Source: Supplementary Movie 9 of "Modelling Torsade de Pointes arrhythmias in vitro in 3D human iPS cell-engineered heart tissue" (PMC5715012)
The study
The authors build beating cardiac tissue sheets, several cell layers thick, from human induced pluripotent stem cell-derived cardiomyocytes mixed with mesenchymal (non-muscle) cells. They test how the sheets respond electrically and mechanically to drugs that block the IKr (hERG) potassium channel, which delays repolarization.

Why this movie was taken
Most of the study's imaging tracks contractile motion; this movie records an electrical signal instead. A single panel shows a sheet loaded with the voltage-sensitive dye FluoVolt (green; brightness reports membrane potential), treated with the IKr blocker E-4031 at 2 µM. The methods give one fluorescence measurement every 33 ms, at 37 °C, on a Nikon A1R MP microscope. No clock is printed, and the playback speed and time since drug addition are not stated. The exact cell ratio and cell line for this sheet are not given with the movie. Scale bar 1 mm.

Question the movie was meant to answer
How does the membrane voltage signal vary across the sheet and over time in the presence of the drug?

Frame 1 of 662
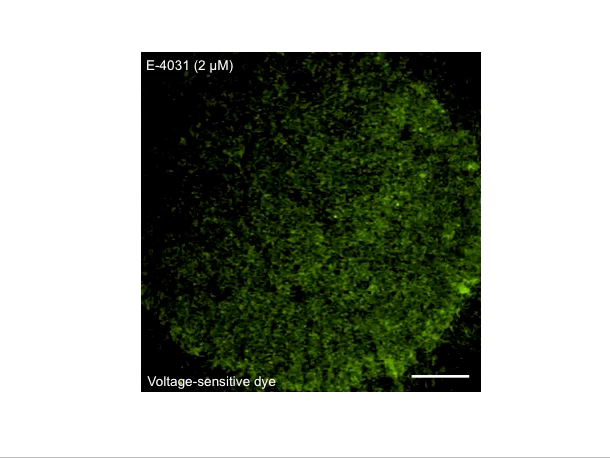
The tissue is a disc of human iPSC-derived cardiomyocytes layered with mesenchymal cells, roughly 6 mm across. The cardiomyocytes fire action potentials: sodium and calcium currents depolarize the membrane, and potassium currents, IKr prominent among them, restore it. Gap junctions normally pass depolarizing current from cell to cell, so one pacemaking site can excite the whole sheet as a wave. Mesenchymal cells do not fire, and depending on their coupling they can load their neighbours electrically or slow and interrupt conduction. E-4031 blocks hERG channels, so repolarization should slow and the refractory period lengthen. If this happens unevenly, early afterdepolarizations or local conduction block could break up the wave, and the movie tests whether the sheet still fires as one unit.

FluoVolt brightens as the membrane depolarizes, and here its signal is patchy, strongest along one flank of the disc and fading toward the opposite edge, with no sharp wavefront between them. That gradient could mean one side is more depolarized, but uneven dye loading, tissue thickness or focus would look the same. A single frame therefore cannot say whether the sheet is resting, excited or repolarizing; only brightness changing over time at each site can separate voltage from this fixed background.

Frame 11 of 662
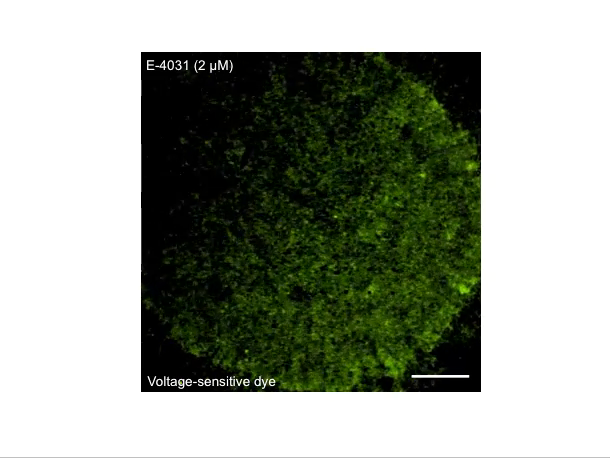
Depolarization is advancing through the sheet toward its bright flank, with repolarization following behind it. Cardiomyocytes in the bright flank begin this interval dim for that tissue, then their FluoVolt signal climbs by about a quarter; tissue between the centre and the lower rim also brightens. Meanwhile the dim side and the centre lose signal, most strongly near the dim edge. The flank is therefore being excited, not simply staying depolarized while its neighbours recover. Bright spots and gaps keep their positions, so movement is unlikely to explain this, and bleaching cannot brighten tissue.

The edge of the brightening moves outward over several frames, as expected when each excited cell passes current to the next. If each movie frame is one 33 ms measurement, the interval lasts about a third of a second, and the front needs most of it to cross the flank, which is slow for cardiac tissue. The decline behind it is more gradual, as repolarization should be, and with IKr blocked it must rely on other potassium currents such as IKs. No complete beat has been seen yet, so neither prolonged action potentials nor the wave's full route is established.

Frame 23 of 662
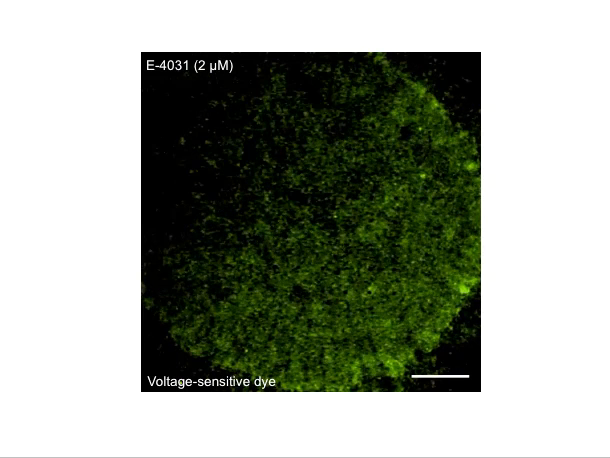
The depolarization is turning along the rim, from the bright flank through the lower rim and into the tissue near the dim side. Cardiomyocytes in the centre, the upper sheet and the upper end of the bright flank lose FluoVolt signal, consistent with continued repolarization there. The rest of the flank peaks and begins to fade as the lower rim brightens. By the end, tissue at the lower left, among the dimmest a moment earlier, is rising clearly. Bright spots and gaps stay in place, so movement is an unlikely cause, and bleaching would not brighten any region.

A sheet excited all at once should rise and fall nearly together. Here the regions peak in sequence over about 0.4 s, if each frame is one 33 ms measurement, and the sequence curves clockwise with the rim. A planar wave would leave by the far side and not bend back, so a curved or rotating wave now fits better; local afterdepolarizations would have to arise in that order by chance. Uneven recovery under IKr block could make a wave bend around tissue that is still refractory. The excited region has not yet returned to where the movie began, so re-entry remains a guess.

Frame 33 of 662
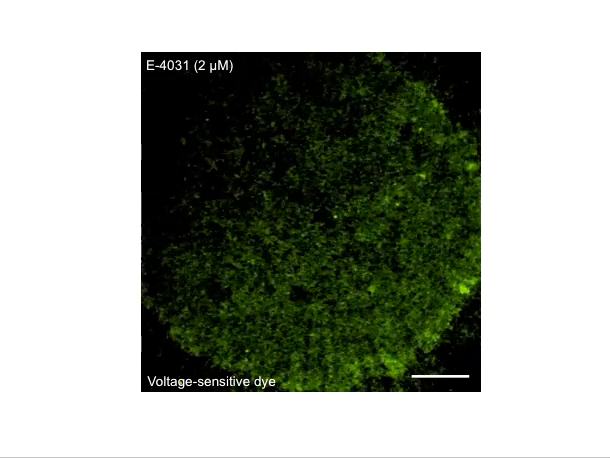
The depolarization has reached the dim side of the sheet and is climbing along it, while the rest of the tissue recovers. Cardiomyocytes at the lower left brighten to a peak, and those at the dim left edge then rise strongly; this edge is faint in absolute signal but shows large voltage swings for its brightness. The centre and upper sheet are near their dimmest, and the bright flank and lower rim are fading, so these regions are probably repolarized or nearly so. Bleaching or a focus change could not dim one half while brightening the other.

The excited band has thus passed from the bright flank along the lower rim to the lower left and then up the dim side. That order is a clockwise turn, and it is a travelling depolarization as well as a spreading recovery. It is now heading toward tissue that was depolarized when the movie began and has had about a second to recover, if each frame is 33 ms. IKr block would lengthen the recovery needed, so whether the wave can re-enter that tissue is the test of a circuit. That return is not complete in these frames.

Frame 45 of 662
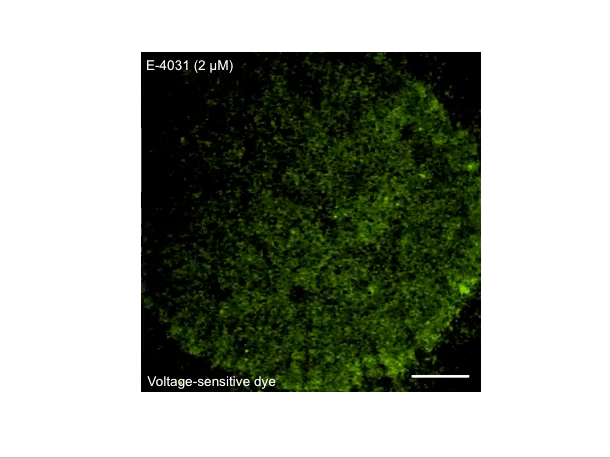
The wave re-enters the upper and central sheet and completes its first visible turn. FluoVolt brightens from the dim side inward, through the upper left and the centre and then toward the bright flank, which is still repolarized. The lower-left tissue behind the wave fades, so neighbouring regions are in opposite phases. Bleaching or a uniform focus change cannot produce this, and the landmarks stay in place. By the end the pattern closely resembles the one at the start of the movie.

Depolarization has now passed from the centre to the flank, the lower rim, the lower left, the dim side and back to the centre in about 44 frames, roughly 1.5 s if each frame is 33 ms. A continuous clockwise circuit of this kind is best explained by re-entry; a new focal beat or a central afterdepolarization would spread outward and not arrive from the dim side. The front advances about 2.5 mm in 0.4 s here, near 0.6 cm/s. Such slow conduction would suit tissue that is poorly coupled or only partly recovered under IKr block. One turn does not show that the circuit is sustained.

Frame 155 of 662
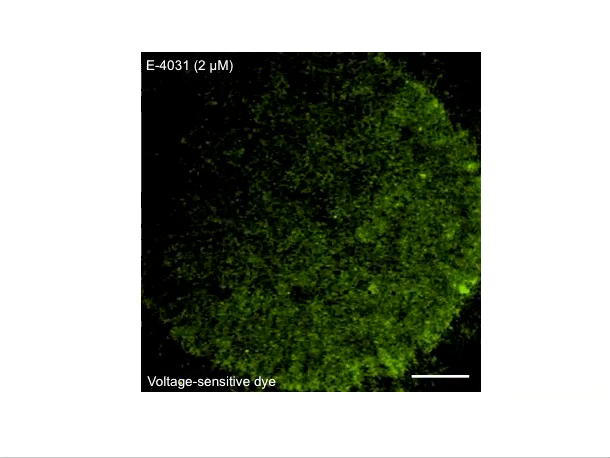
The sheet is sustaining a re-entrant wave, with depolarization circling clockwise through tissue that has had time to recover. About two and a half turns have passed. In each, FluoVolt signal strengthens in the lower-left tissue, climbs the dim left side, spreads through the centre and upper sheet, shifts to the bright right flank, then returns along the lower rim. The centre is dim again now, much as it was about 44 frames earlier, so its dimness relative to the previous frame reflects a different phase, not lost excitability.

All the phases meet at one place in the lower-left part of the disc, about 0.4 mm from the small gap, where the signal barely changes while the tissue around it peaks in turn. A focal source would show full action potentials at its origin, so this pivot strongly favours re-entry. If each frame is 33 ms, a turn takes about 1.5 s and the front crosses the mid-sheet at roughly 0.4–0.5 cm/s. Human iPSC-cardiomyocyte layers paced at 0.5–1 Hz conduct at about 9–11 cm/s [PMC7844414]. Incomplete recovery under IKr block and mesenchymal loading could both slow conduction, but this movie has no drug-free comparison.

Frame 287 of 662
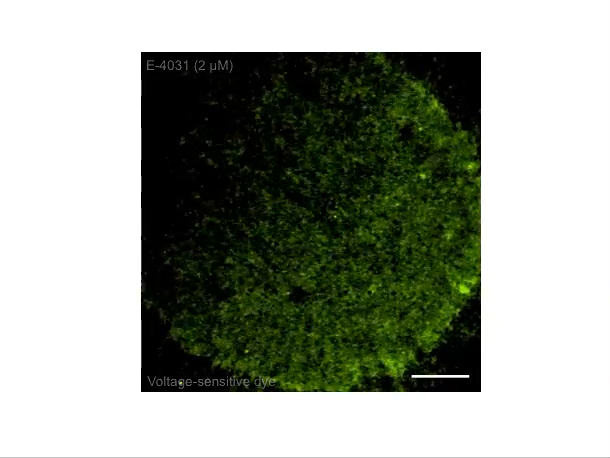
The cardiomyocytes are sustaining the same circulating excitation, with no sign that it has ended or fragmented. In the latest repeat, FluoVolt signal rises in the lower-left tissue as the right flank fades. It then climbs the dim left side, fills the centre, moves into the upper sheet and right flank, and leaves the centre dim again. The order and direction are as before, and the period is still about 44 frames, so three turns separate this frame from the last, which it closely resembles. Average signal has hardly changed, so there is little bleaching to correct for.

The pivot has stayed within about a tenth of a millimetre of the same place, near the small gap. A stable circuit also requires each region to recover before the wave returns. Cells stay above half of their peak signal for a little under half of each turn, about 0.65 s if each frame is 33 ms, so even action potentials prolonged by IKr block can finish in time; slow conduction probably makes such a circuit fit in this small disc. The whole sheet is never at rest, and depolarization can be followed all the way round, which a pacemaker would not produce.

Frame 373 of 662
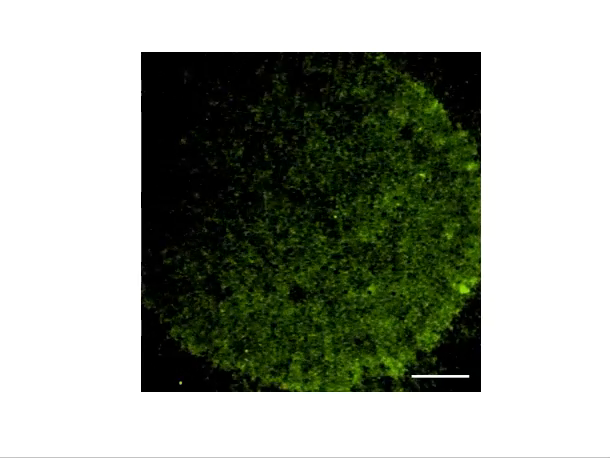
The cardiomyocytes are still carrying the same re-entrant excitation, and its route has changed little over about two more turns. FluoVolt brightens through the lower-left tissue and centre as the right flank fades, reaches the upper right and right flank, then weakens in the centre while the right flank and lower right stay relatively bright. The period remains about 44 frames, and the pattern nearly matches the last one.

This repeatability suggests that tissue ahead of the wave regains excitability at similar times on each turn, despite IKr block. In other sheets of this study given the same class of treatment, the centre of rotation sometimes wanders; here it keeps its place, so the wave is probably anchored. In other cardiac preparations a drifting spiral can attach to an obstacle or heterogeneity [PMC6195347]. The small gap lies about 0.4 mm from the pivot and could serve as that anchor, as could a patch rich in mesenchymal cells, but cell types are not distinguished and the pivot does not sit exactly on the gap. What holds it is therefore still a guess.

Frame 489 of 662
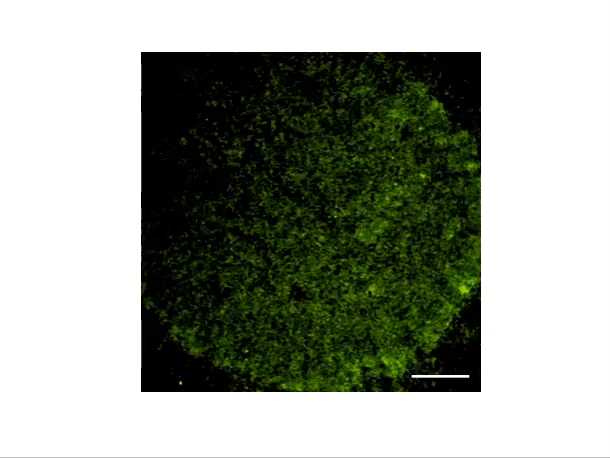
The sheet is still carrying the same circulating re-entrant excitation, with no change in direction and a period still near 44 frames. The cardiomyocytes of the centre and upper sheet are now depolarized, whereas in the previous frame they were mostly recovered and the right flank and lower tissue carried more of the signal. That difference is one of phase, because about two and two-thirds turns separate the frames. In the latest turn, FluoVolt fades from the upper centre while the right flank and lower rim stay bright, rises in the lower-left tissue as that flank weakens, then refills the centre and upper sheet.

The dim, recovered sector moves around the sheet ahead of the returning signal. This may be an excitable gap: despite IKr block, cells repolarize before the wave arrives, which would help explain why it neither stops nor breaks up. Slow conduction probably provides that time. Recovered voltage does not prove spare excitability, however, since that would need a test stimulus. The pivot near the small gap has not moved appreciably.

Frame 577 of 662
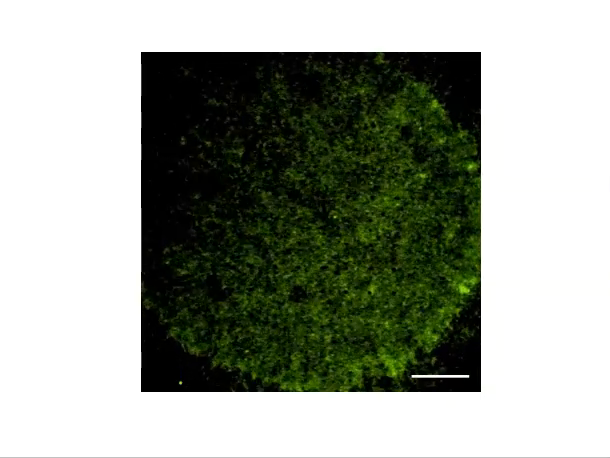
The cardiomyocytes are still sustaining the same rotation, and two further turns have brought them back to almost the same phase. FluoVolt is again strong through the centre and upper sheet while the right flank is just about to be excited, as 88 frames earlier, so the period has held near 44 frames. In the latest turn, signal leaves the upper centre, persists along the right flank and lower rim, and builds in the lower-left tissue. It then climbs the left side and re-enters the centre and upper sheet. The next rise begins while the previous depolarization is still fading elsewhere, as re-entry requires. The signal is as strong as it was two turns ago.

Excitation was already circulating at the start of the movie, so we see maintenance and not onset. Uneven repolarization under IKr block may have caused one-way block that started it, but without drug-free frames that is a guess. The pivot remains beside the small gap.

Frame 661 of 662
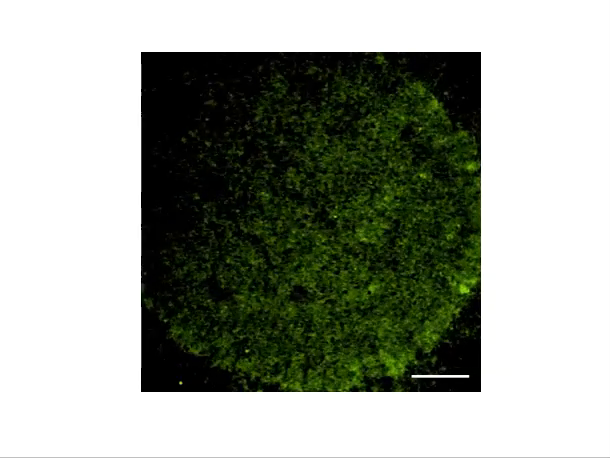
The cardiomyocytes are still sustaining the rotation as the recording ends, completing nearly two more turns since the last note. In the latest turn, FluoVolt signal leaves the centre for the bright flank, moves along the adjoining rim as the upper sheet repolarizes, then rises on the far side of the small gap and refills the centre. The pattern again resembles that of 44 frames earlier, so the period has held. That makes roughly 15 turns across the movie, or about 22 s if each frame is 33 ms.

Such persistence around one fixed pivot, with some tissue always depolarized while another sector recovers, is stable, anchored spiral-wave re-entry. A single steady rotor would give a regular rhythm, more like monomorphic tachycardia than the shifting waveform of torsades de pointes. In dogs with heart block given dofetilide, another IKr blocker, re-entry circuits help sustain the longer torsades episodes while focal beats sustain the short ones [PMC10411729]. This sheet may model the tissue-level basis of the re-entrant part, though the drug's causal role and what holds the pivot remain undemonstrated here.

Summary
The cardiomyocytes fire action potentials and pass current to neighbours, normally through gap junctions. Potassium currents, including the IKr that E-4031 blocks, then restore excitability; the mesenchymal cells can slow or interrupt conduction. FluoVolt shows a depolarized band turning clockwise, as displayed, through this sheet from the first frames to the last. In each turn, signal rises in the lower-left tissue, climbs the dim left side, fills the centre and upper sheet, moves to the right flank, and returns along the lower rim. The first turn is complete by frame 45. The period stays near 44 frames, about 1.5 s if each frame is 33 ms, giving roughly 15 turns in 22 s. All phases meet at one pivot in the lower-left part of the disc, where the signal hardly changes. This is sustained, anchored spiral-wave re-entry: slow conduction probably lets each region recover before the wave returns, even with IKr blocked. No start, stop or break-up was seen. Overall dimming is only about 3%, probably bleaching.

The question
The movie answers this. Membrane voltage varies in space as a rotating wave and repeats in time. At frame 1 the centre and upper sheet are depolarized; at frame 11 the right flank is; at frame 23 the lower rim and lower left are; at frame 33 the left side is; and at frame 45 the centre and upper sheet are again. Frame 155 shows a recovered centre with the right flank and lower tissue depolarized; frame 489 shows the centre and upper sheet depolarized. Fixed brightness differences probably reflect dye, thickness or focus. Signal relative to each site's own average reveals the whole route, including the dim left edge, and a continuous single turn of phase around the pivot argues strongly against a focus with curved conduction. Without drug-free frames of this sheet, E-4031's causal role is untested here. In another sheet of this study, shown before drug, beats about 2 s apart crossed as one-way waves; re-entry appeared after drug.

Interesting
First, conduction seems very slow, about 0.4–0.5 cm/s across the mid-sheet, against about 9–11 cm/s in paced human iPSC-cardiomyocyte layers [PMC7844414]. Mesenchymal cells may load or separate cardiomyocytes; unexcitable fibroblasts slow conduction in rat layers, but only from about 27 to 21 cm/s [PMC3564921]. The wave may also meet partly recovered tissue, or playback may be slowed: two other treated sheets with a printed time axis re-entered every 0.3–0.6 s. The ordering is secure; absolute times depend on the assumed frame rate. Activation maps at several pacing rates, cell ratios and gap-junction levels, with and without drug and with a clock, would separate these causes.

Second, the rotation is unusually steady: the pivot stays within about 0.1 mm, some 0.4 mm from a small fixed gap. Obstacles can anchor spirals in other preparations [PMC6195347], but the pivot is beside the gap, not on it, so what holds it is a guess. Staining could identify its cells, and local ablation or an optogenetic block there could test it.

Third, the sheet barely moves, with less than about 2 µm of in-plane motion in step with the wave. Contraction may be weak during re-entry, out-of-phase regions may restrain each other, or adhesion or an unstated contraction inhibitor may limit motion. It also means the fluorescence cycle is not a movement artefact. Why motion is so small is unresolved. Simultaneous voltage, calcium and motion imaging, before and after a terminating stimulus, would test this.

